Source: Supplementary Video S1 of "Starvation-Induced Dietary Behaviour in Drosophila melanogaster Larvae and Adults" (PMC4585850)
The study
The authors keep Drosophila melanogaster larvae on nutrient-poor medium or standard cornmeal medium, present them with different possible food sources, and observe their behaviour.

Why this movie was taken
It belongs to the assay in which starved larvae are presented with eggs of their own species. According to the methods, behavioural assays used wild-type Canton-S larvae and w1118 eggs; eggs were dechorionated and soaked in food dye, and larvae were kept on nutrient-poor medium before the eggs were added. The red objects are dyed eggs and the pale, translucent animal is an undyed larva. The dye is a tracer for egg material. The view is a single colour panel, apparently through a stereomicroscope, with a wide black border. No clock or scale bar is visible in the two frames seen; frame interval, playback speed and exact larval age are not stated. In this assay larvae were observed at intervals for up to 3 hours.

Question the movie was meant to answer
How does a starved larva behave in the presence of dyed eggs, and where is the dye over time?

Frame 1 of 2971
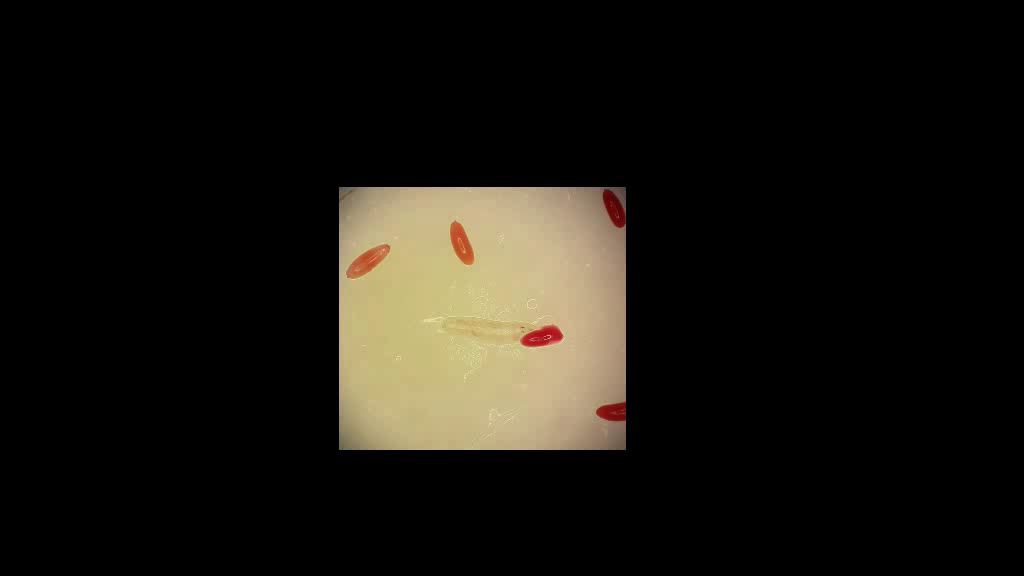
A starved Drosophila larva lies against an egg of its own species, and the experiment asks whether it will treat that egg as food. Larvae normally feed by rhythmically extending and retracting the head, scraping with paired mouth hooks, and sucking the loosened material in with a muscular pharynx that passes it through the oesophagus to the midgut. In other work, hunger signalling, including neuropeptide F, makes larvae accept poorer or noxious food (PMC6451361). The egg is a rich store of yolk protein and lipid, but even without its chorion it is still enclosed by a thin wax layer and the tough vitelline membrane. In other work, larvae left dechorionated eggs alone but ate eggs that were pricked or had lost their wax layer and were leaking (PMC6328083). Because the body wall is translucent, swallowed dye should show up in the gut.

The larva is only a little over twice an egg's length, so it is probably a first or small second instar. Its dark mouthparts appear to lie at the end touching the egg, so the head is probably engaged with it. That egg is dented and irregular while the others keep smooth ellipsoid outlines, suggesting lost turgor, though handling could have damaged it earlier. Most of the gut is undyed; a faint tint beside the egg could be leaked or just-swallowed dye. Contact is clear, but ingestion is not yet shown.

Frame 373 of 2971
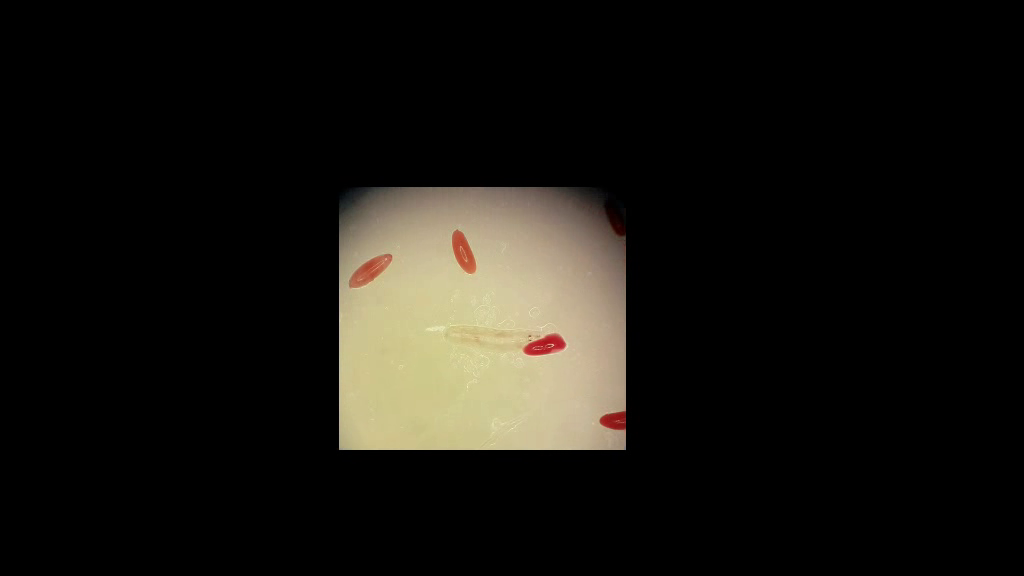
The larva stays anchored beside the egg and strokes its head against it in a steady rhythm, which fits probing or scraping more than crawling. Its rear end and trunk hold their place relative to the egg, while the dark cephalopharyngeal skeleton, the hardened apparatus that carries the mouth hooks, moves back and forth roughly once every 16 frames. Its average position also creeps forward along the egg's dented flank, by about a tenth of an egg length. In other work, separate groups of motor neurons drive head tilting, mouth-hook movement and pharyngeal pumping, and the rhythm for them arises in the subesophageal zone (PMC4529123).

The egg keeps its dented shape and strong dye, so there is no visible sign of large-scale emptying. The gut also remains undyed, and the faint tint noted earlier has not grown into a dyed stream, which weakens the swallowed-dye reading. The larva is probably still working at the vitelline membrane or taking too little to see; ingestion remains unproven.

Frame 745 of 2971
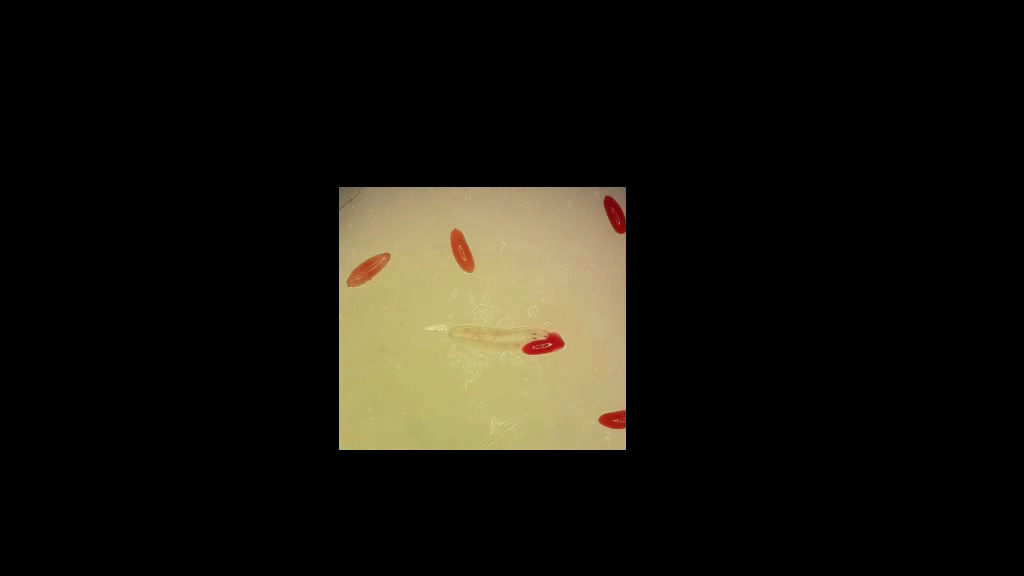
The larva steps closer to the same egg and pushes its head into the dented flank. Around frames 450 to 475 its tail and trunk move forward by about a twentieth of body length, while the cephalopharyngeal skeleton keeps stroking, about once every 18 frames, and gains ground along the egg. From about frame 705 the strokes almost stop with the head held forward in the flank. This fits an animal that first braces closer and then keeps its mouth hooks pressed or hooked into one spot, perhaps while sucking.

By the end, the egg's outline is notched where the head meets it, and a thin rim of dye curves around the front of the head. The vitelline membrane may have been torn, letting dyed yolk seep out, or an intact but slack egg may simply be folding around the head; no tear is visible. The rim appears only late in the interval, so it needs to persist or spread to count as leakage.

A small brownish patch, probably a stretch of gut, comes into view on the trunk's lower edge at about frame 406 and moves to the body axis at about frame 626. It is more brown than red, so it could be ordinary gut contents, and no dyed stream joins it to the mouth. The egg has not obviously shrunk. Sustained work at one site favours attempted feeding over chance contact, but swallowing is still not shown.

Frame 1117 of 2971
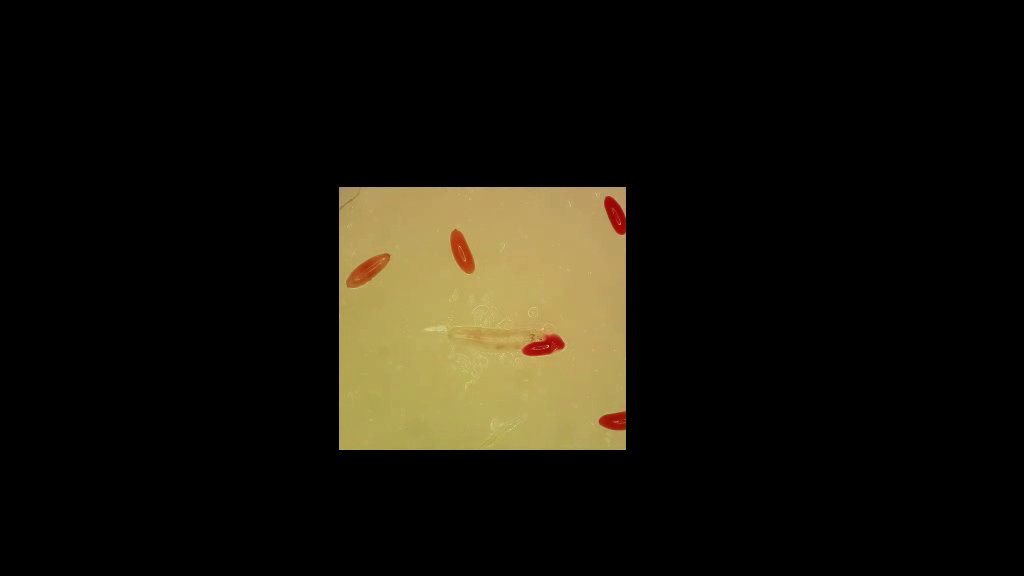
The larva rests its strokes, swings its head outward and then returns to the same notch. The cephalopharyngeal skeleton stays nearly still in the notch until about frame 790, then shifts further forward and swings out along the egg's flank at about frames 890 to 960, and is back at the notch, stroking again, by about frame 1000. The trunk stays anchored throughout, so this is a search with the head around one feeding site and not a departure. The egg's flank becomes more deeply notched beside the head and its far end creases. A pale zone at that end was already there before the head pushed in, so it does not show new loss of contents. Pushing alone could fold an already limp egg, and no tear is visible.

The dye rim around the head changes as the head moves instead of spreading steadily, so it is weak evidence for leakage. The head looks faintly pink during the outward swing, and a slightly redder patch appears in the rear half of the trunk, where the gut runs. This could be the first swallowed dye, but the whole scene has also become warmer in tone, and no continuous dyed stream links mouth to gut. Ingestion is more plausible, not yet proven.

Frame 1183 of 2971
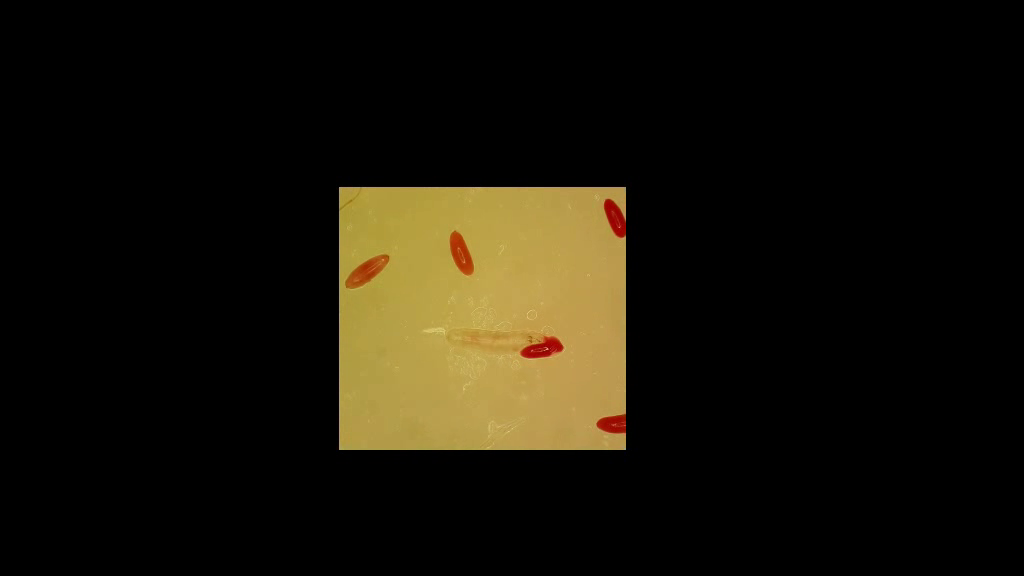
The larva continues its stroke cycle at the same site, about once every 20 frames, and nothing here shows a surge of feeding. The cephalopharyngeal skeleton makes small forward and backward excursions against the egg while the tail and trunk stay anchored, as expected if head muscles drive the mouth hooks repeatedly into one spot. The egg's dyed flank shifts with these strokes, closing around the head and then exposing its pale tip again. So the changing dye rim mostly follows head movement, and the egg is a soft, yielding mass at this site.

The egg keeps its notch, crease and pale far end, which fits a lasting loss of turgor, but it has not shrunk measurably. Inside the still trunk, a brownish stretch of gut at the lower edge moves to the body axis at about frame 1156, with a thin line briefly joining the two positions, as if a fold of midgut swings inward. The reddish patch in the rear trunk persists without moving along the gut, and no dyed stream links it to the mouth. Small sips of yolk could be taken with each stroke, but the tint cannot yet be distinguished from the scene's shifting tone.

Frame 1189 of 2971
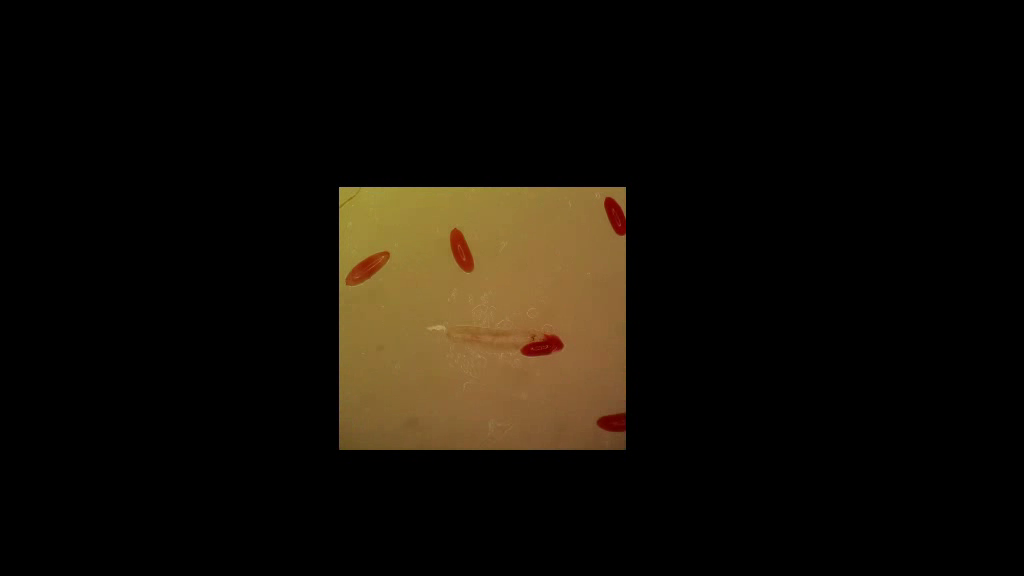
The larva stays engaged with the same egg, and no new feeding step is visible over these few frames. The cephalopharyngeal skeleton makes at most a slight forward shift relative to the egg, within the range of its earlier strokes, while the trunk and tail stay anchored. The egg keeps its notch and bulk, so there is no sign of a sudden rupture or rapid emptying.

The abrupt darkening and warmer tone affect the untouched eggs and the medium as well, so they reflect lighting and not dye spreading from the attacked egg. That matters for the gut: the faint reddish patch in the rear trunk remains in about the same place, but its colour cannot be compared reliably across this change. Swallowed dye would be better shown by a patch that grows or travels along the midgut, or by a dyed stream from the pharynx, and neither appears here.

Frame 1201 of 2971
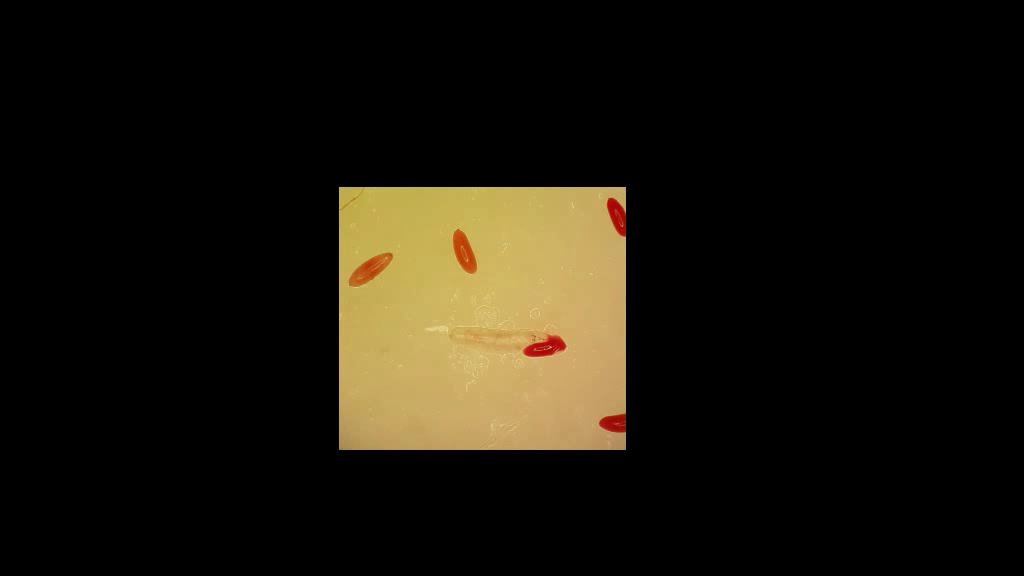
The larva stays locked onto the same egg without a new feeding step, but the brighter light makes its gut easier to judge. A faint reddish streak along the body axis is still there, so the deepened tone of the darker frames did not create it. The streak lies in the rear half of the trunk. That position and shape fit contents of the posterior midgut or hindgut, perhaps a little dye swallowed earlier and carried back by peristalsis. Natural gut colour remains possible, and no dyed stream links it to the mouth.

The cephalopharyngeal skeleton now shows as paired dark elements reaching toward the egg's notch, mostly because the light is better; any protraction is within earlier strokes. Larva and eggs shift together, so this is not crawling. The egg keeps its bulk and pale, slack margin, so any uptake over this interval is too small to see.

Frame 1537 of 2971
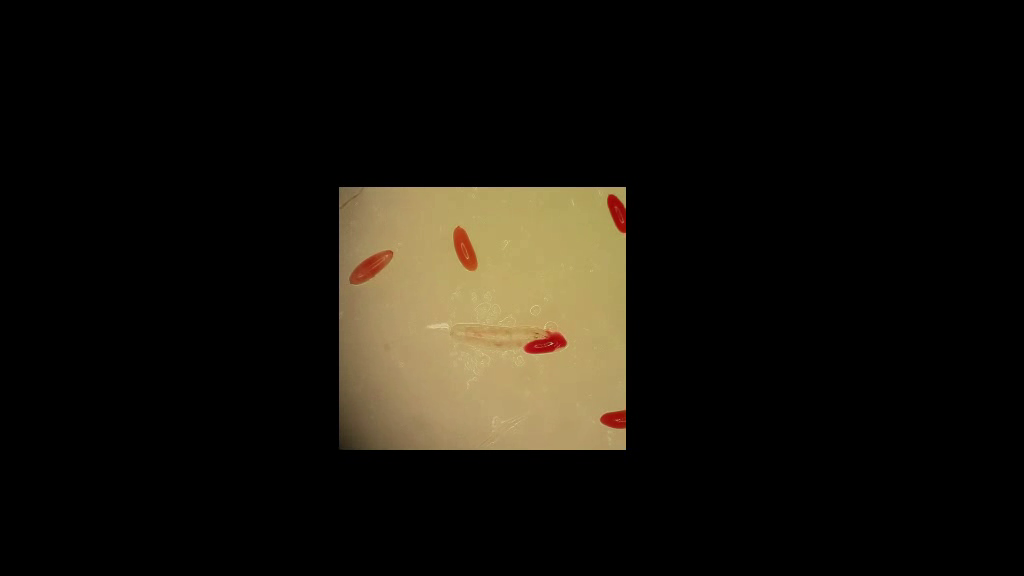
The larva is still feeding or trying to feed at the same wound-like notch, and a stretch of its gut swings between two positions inside a still trunk. The reddish-brown stretch lies on the body axis at first, moves to the trunk's lower edge at about frame 1346, returns to the axis at about 1466 and goes back to the lower edge at about 1536. Whenever it leaves one place, colour appears at the other, and a thin line joins the two as it moves at about frame 1461. So this is one fold of gut swinging or being squeezed, probably by contractions of the gut's own muscle, and not dye arriving or leaving. Other work finds about ten contractions a minute at one midgut junction in dissected larvae (PMC2933646).

The reddish streak in the rear half of the trunk persists as the scene turns greyer and less warm, so warm lighting alone does not explain it, and the case for swallowed dye grows modestly stronger. The cephalopharyngeal skeleton keeps up small strokes, about one every 20 frames, while the tail stays anchored. Dye repeatedly borders the head tip and ends as a thin pink film, which fits yolk seeping out or the soft egg folding over it. The egg keeps most of its bulk, so uptake, if occurring, is slow; no dyed stream yet joins mouth to gut.

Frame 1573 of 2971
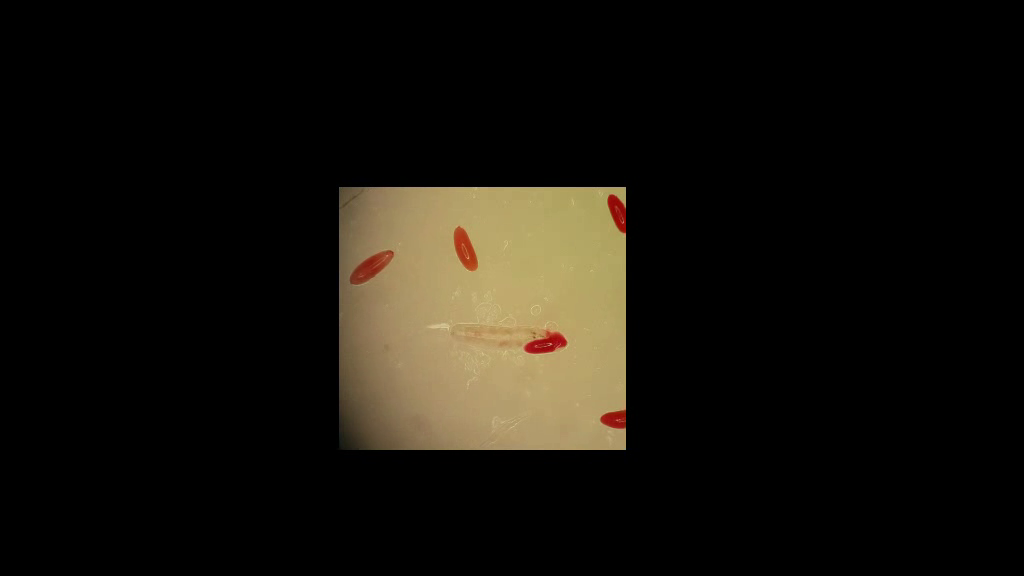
The larva keeps working at the same notch, and the fold of gut that swung outward settles at the trunk's lower edge inside an almost stationary body. The reddish-brown patch stays visible through this interval, becomes somewhat more distinct and ends slightly nearer the head, while the tail holds its place. The small headward shift is probably the end of the outward swing, though each head stroke could also tug the gut forward. The streak in the rear trunk remains too, so more than one stretch of gut probably holds coloured contents, though swallowed dye is not yet separable from natural gut colour.

The cephalopharyngeal skeleton makes only small excursions, and the pink film still borders the head tip, which favours a lasting smear of yolk over momentary folding. The egg's bulk is unchanged, and no dyed stream passes behind the mouthparts.

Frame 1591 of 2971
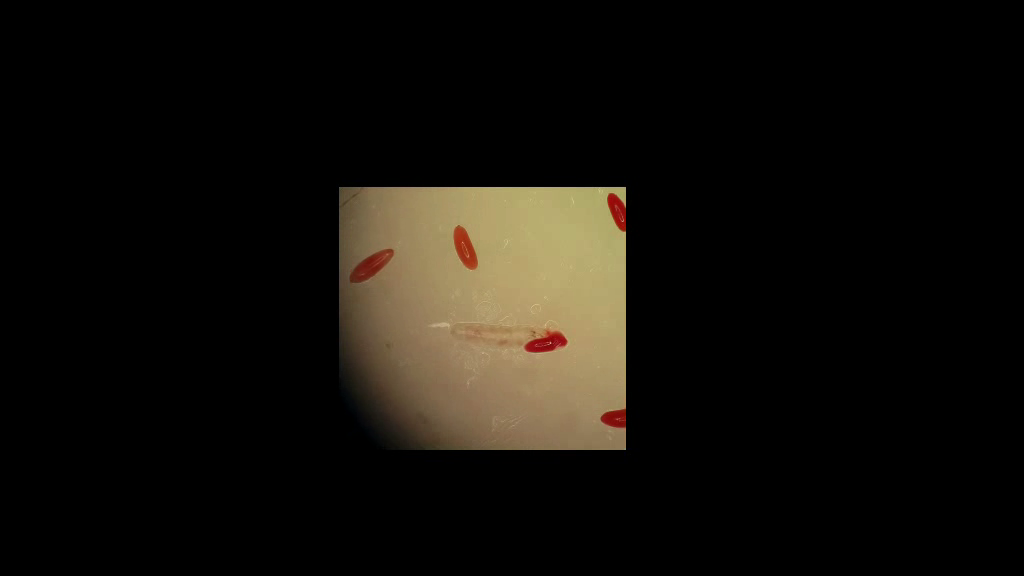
The larva stays at the same notch and no new feeding step appears. The cephalopharyngeal skeleton shifts only slightly, within its earlier stroke range, while the trunk and tail hold their place relative to the egg. The pink film persists around the head tip, which again fits a lasting smear of yolk, but the egg's bulk is unchanged.

The reddish-brown patch along the trunk's lower edge stays put relative to the egg, so the slight headward shift noted before has not continued. That weakens the case for peristaltic transport, and tugging by head strokes explains such a small displacement equally well. The streak in the rear trunk looks a little redder at the end, but uneven illumination is changing across the field, so this cannot be counted as new dye. Both coloured stretches persist without a dyed stream behind the mouthparts, leaving slow ingestion plausible but unproven.

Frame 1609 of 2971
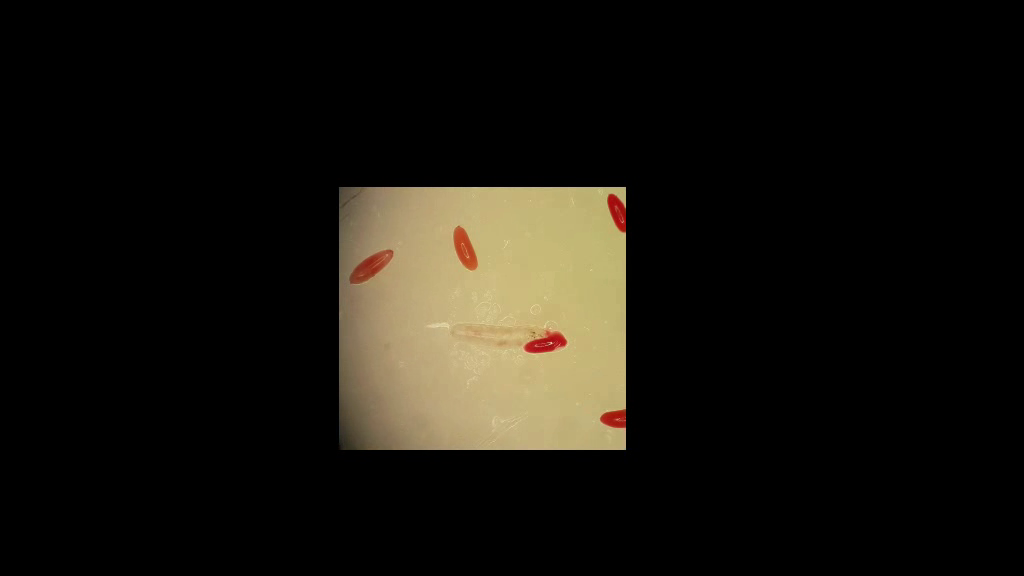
The larva holds its place at the same notch and shows no new feeding step. The cephalopharyngeal skeleton stays beside the egg's flank with at most a tiny shift, the tail and trunk do not move relative to the egg, and the egg keeps its bulk, so no burst of uptake occurs here. The pink film still borders the head tip, consistent with a lasting yolk smear.

The changing illumination offers a useful check on the gut. As light spreads across the field, the streak in the rear trunk looks paler, so its slightly redder look in the last note was probably lighting and not arriving dye. The reddish-brown patch along the trunk's lower edge stays distinct and in place, so it is probably a real stretch of coloured gut contents, though its brownish tone could be ordinary food or gut colour as easily as diluted dye. No dyed stream passes behind the mouthparts, and ingestion remains unproven.

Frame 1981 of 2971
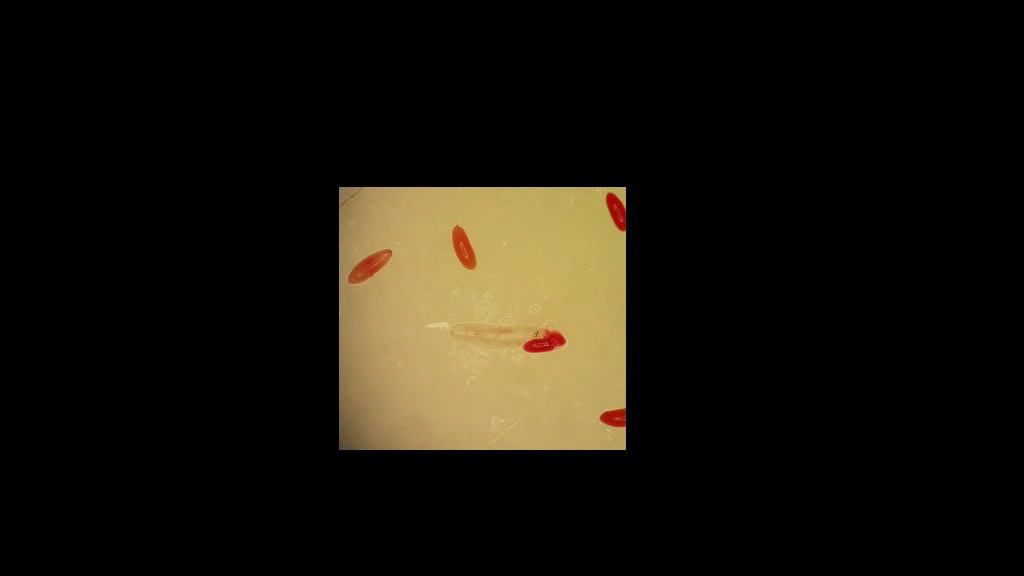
The egg is yielding further at the attacked site, and the larva's gut rearranges late in the interval. A crease deepens across the egg's dyed mass until it looks almost two-lobed, while its overall length barely changes. The head is still working there, with strokes among the largest so far and about one every 21 frames, which fits a slack vitelline membrane folding as yolk is lost or pushed aside. A pink zone now borders more of the head, so a breach is more likely, though no tear is visible.

The reddish-brown patch holds its place on the trunk's lower edge until about frame 1941, then is gone, and a reddish streak along the body axis reaches further forward than before. The patch stayed visible in similarly warm light, so lighting alone does not explain its loss. This is the same exchange of positions seen before, so a fold of gut has probably swung back to the axis; it does not show contents being carried along the gut. No dyed stream from the mouth is visible, so ingestion is more plausible but still unproven.

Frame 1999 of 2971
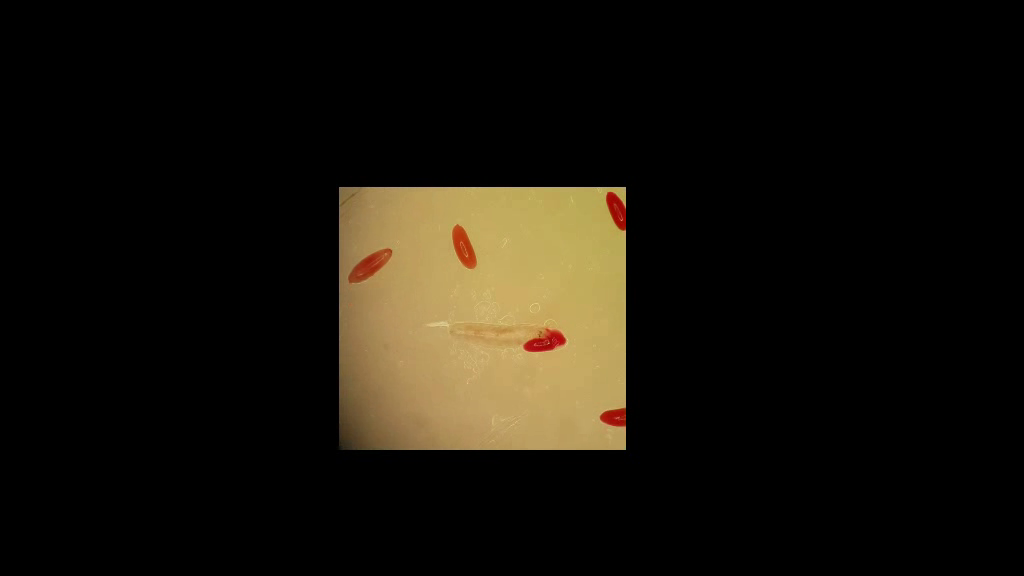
The larva makes another stroke at the same site, and the egg's response shows how soft it has become. While the cephalopharyngeal skeleton is still drawn back, the crease across the egg closes up and the dyed mass regains a fuller outline. The skeleton then protracts toward the egg, with the trunk and tail held in place. The two-lobed shape I took as further yielding is therefore at least partly reversible, and by itself is weak evidence for lost yolk. Pressure from the head, or yolk shifting under a slack vitelline membrane, probably opens and closes the fold.

Pink material still borders the head, so a breach remains likely though unseen. The faint reddish streak along the trunk's axis persists and looks less uniform at the end, but changing light makes this uncertain. The patch on the lower edge has not clearly returned, and no dyed stream passes behind the mouthparts, so swallowing remains unproven.

